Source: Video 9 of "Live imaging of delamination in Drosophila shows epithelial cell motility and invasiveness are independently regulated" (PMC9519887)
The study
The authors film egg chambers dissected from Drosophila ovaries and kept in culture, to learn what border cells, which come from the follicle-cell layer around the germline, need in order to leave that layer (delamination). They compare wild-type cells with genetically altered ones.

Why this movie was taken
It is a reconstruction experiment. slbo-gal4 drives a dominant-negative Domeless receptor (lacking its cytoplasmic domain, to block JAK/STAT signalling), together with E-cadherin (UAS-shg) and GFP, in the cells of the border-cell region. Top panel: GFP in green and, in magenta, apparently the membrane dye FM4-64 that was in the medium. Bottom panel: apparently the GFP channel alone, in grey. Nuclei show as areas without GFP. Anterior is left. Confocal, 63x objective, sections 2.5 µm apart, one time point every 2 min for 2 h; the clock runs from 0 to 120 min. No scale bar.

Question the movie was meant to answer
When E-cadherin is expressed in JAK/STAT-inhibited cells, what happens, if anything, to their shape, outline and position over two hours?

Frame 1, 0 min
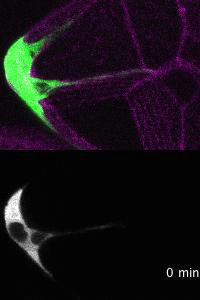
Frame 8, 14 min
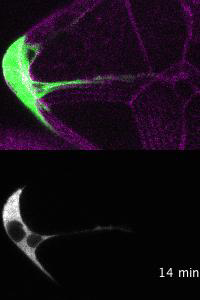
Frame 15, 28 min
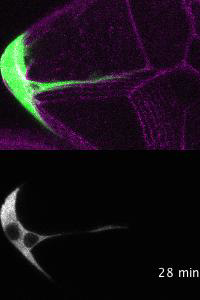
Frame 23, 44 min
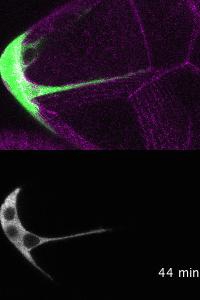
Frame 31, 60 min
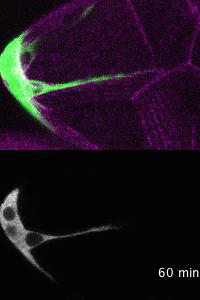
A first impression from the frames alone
The process lengthens as its nurse-cell anchor recedes, while its nucleus is not pulled inward. Seen: the process spans the anterior nurse cell throughout. Its visible end stays at or near the first nurse-cell junction, although that junction moves away from the anterior cap and the cap itself drifts anteriorly. The nucleus-like oval at the base never moves toward the germline. Known: border cells use E-cadherin for grip on nurse cells. Inference: with E-cadherin supplied, the process may act as a tether stretched by nurse-cell elongation rather than as a pulling arm. Grip would then be separable from traction and release. The process already exists at 0 min, so its origin is not seen.

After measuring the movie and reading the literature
A long arm lengthens; towing remains unproven
In one fly egg chamber, a thin arm sent inward by cells blocked from becoming migratory, and given extra E-cadherin, gets longer over two hours while its nucleus stays put; whether it grows or is towed by the germline cells cannot be settled from this movie.

What cannot be tested comes first: one process in one chamber, no z-stack, no cut, no tension probe. Cause is therefore inferred.

Cells at the front of the egg chamber that are blocked in JAK/STAT signalling stay flat. Given E-cadherin, one sends a long thin arm between the nurse cells. The first reader proposed a tether, held at the first nurse-cell junction and drawn out as the nurse cell elongates.

The shape changes stand (1 of 1). From its nucleus the arm measures 117 px at the start and 140 px at the end. The junction recedes by about 18 px, and the cap edge drifts about 6 px forward. The nucleus moves with the cap and never inward.

Whether the end stays at the junction depends on how the end is defined. Its faint edge lies 7-13 px short of the junction for much of 24-60 min, then gains on it at about 17 px/h, and GFP beyond the junction rises. But the bright terminal peak stays within about 5 px of the junction from about 70 min on, and the totals for lengthening and recession nearly agree. Those two facts favour the tether. The edge could advance because the end brightens or spreads. The early retreat may be optical, since the scene changes in the first 40 min.

Comparison movies are of other genotypes. The receptor block alone shows no arm in an hour; there the junction and cap both drift, with only about 3 px net separation. With Slbo the extension is thick and its tip falls back, from about 103 to 72 px, although a nearby junction recedes 16 px. Slbo mutants with E-cadherin have a short extension whose tip varies between 75 and 92 px. Wild-type clusters leave the layer.

The paper already gives the biology: these extensions are thin, grow without retracting and seem to lack traction machinery, and cell movement is not rescued. Its Fig 5A, apparently another chamber, goes from a stub to beyond the frame, which is outgrowth rather than stretching of an existing link.

I favour growth without pull, with some stretch (55%), over a pure tether (25%) or an optical effect (20%). The separation of protrusion from traction is the authors' point. What is left is a junction-relative measurement from one chamber, which does not decide between growing and being towed.

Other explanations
(a) Tip held at J1 and the process stretched by nurse-cell elongation (the finding): about 25%. For: equal end-point totals and the terminal peak near J1 over the last 50 min. Against: the process was 7-13 px short of J1 for much of 24-60 min, the edge gains on J1 later, and Fig 5A starts from a stub. Holding and growing can coexist.
(b) Depth drift, roll, or brightening of the terminal end makes the edge seem to retreat and advance: about 20% as the main cause of the second-hour edge gain, about 60% for the early dip. For: early scene changes, brightness-based edge, small shift of the peak. Against: edge gain at thresholds 12, 16 and 20, steady nuclear area in the second hour. Cannot be excluded without z-stacks.
(c) FM4-64 bleed into green: unlikely, because green beyond J1 is near zero in mid-movie although the membrane is stained.

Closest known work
PMC9519887 (opened, source; nearest): same movie and genotype; growth without retraction, no movement, traction lacking. Left over: the tip-versus-junction measurement in one chamber.
PMC5561127 (opened by passages): zebrafish olfactory placode, axons extend because cell bodies move passively away from tips attached to the brain. Same tether idea; here the nucleus moves no more than the cap and anchoring is unproven.
PMC8728034 (opened by passages): states, citing Niewiadomska 1999 and Cai 2014, that E-cadherin adhesion to nurse cells gives border cells traction; not this reconstruction.
PMC6718686 (abstract only): protrusion restriction and contractility in border cells.
PMC4118667 (Cai 2014): not in the open collection; not used.

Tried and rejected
Earlier claim that the tip clearly moves past J1: narrowed, because the terminal peak stays within about 5 px of J1. Fixed-threshold tip calls: threshold-dependent before 60 min, replaced by flank-subtracted contrast. Bottom-panel tip: nearly constant, rejected as length because it seems to mark where the process leaves one slice. First nuclear tracker crashed, replaced. Simple stem maxima jumped late; windowed fit used. Phase correlation: regional shifts differ, upper left near zero, so no rigid correction was applied; distances between features were used. Movie 10 nuclear tracker stuck, not used. No duplicate frames.

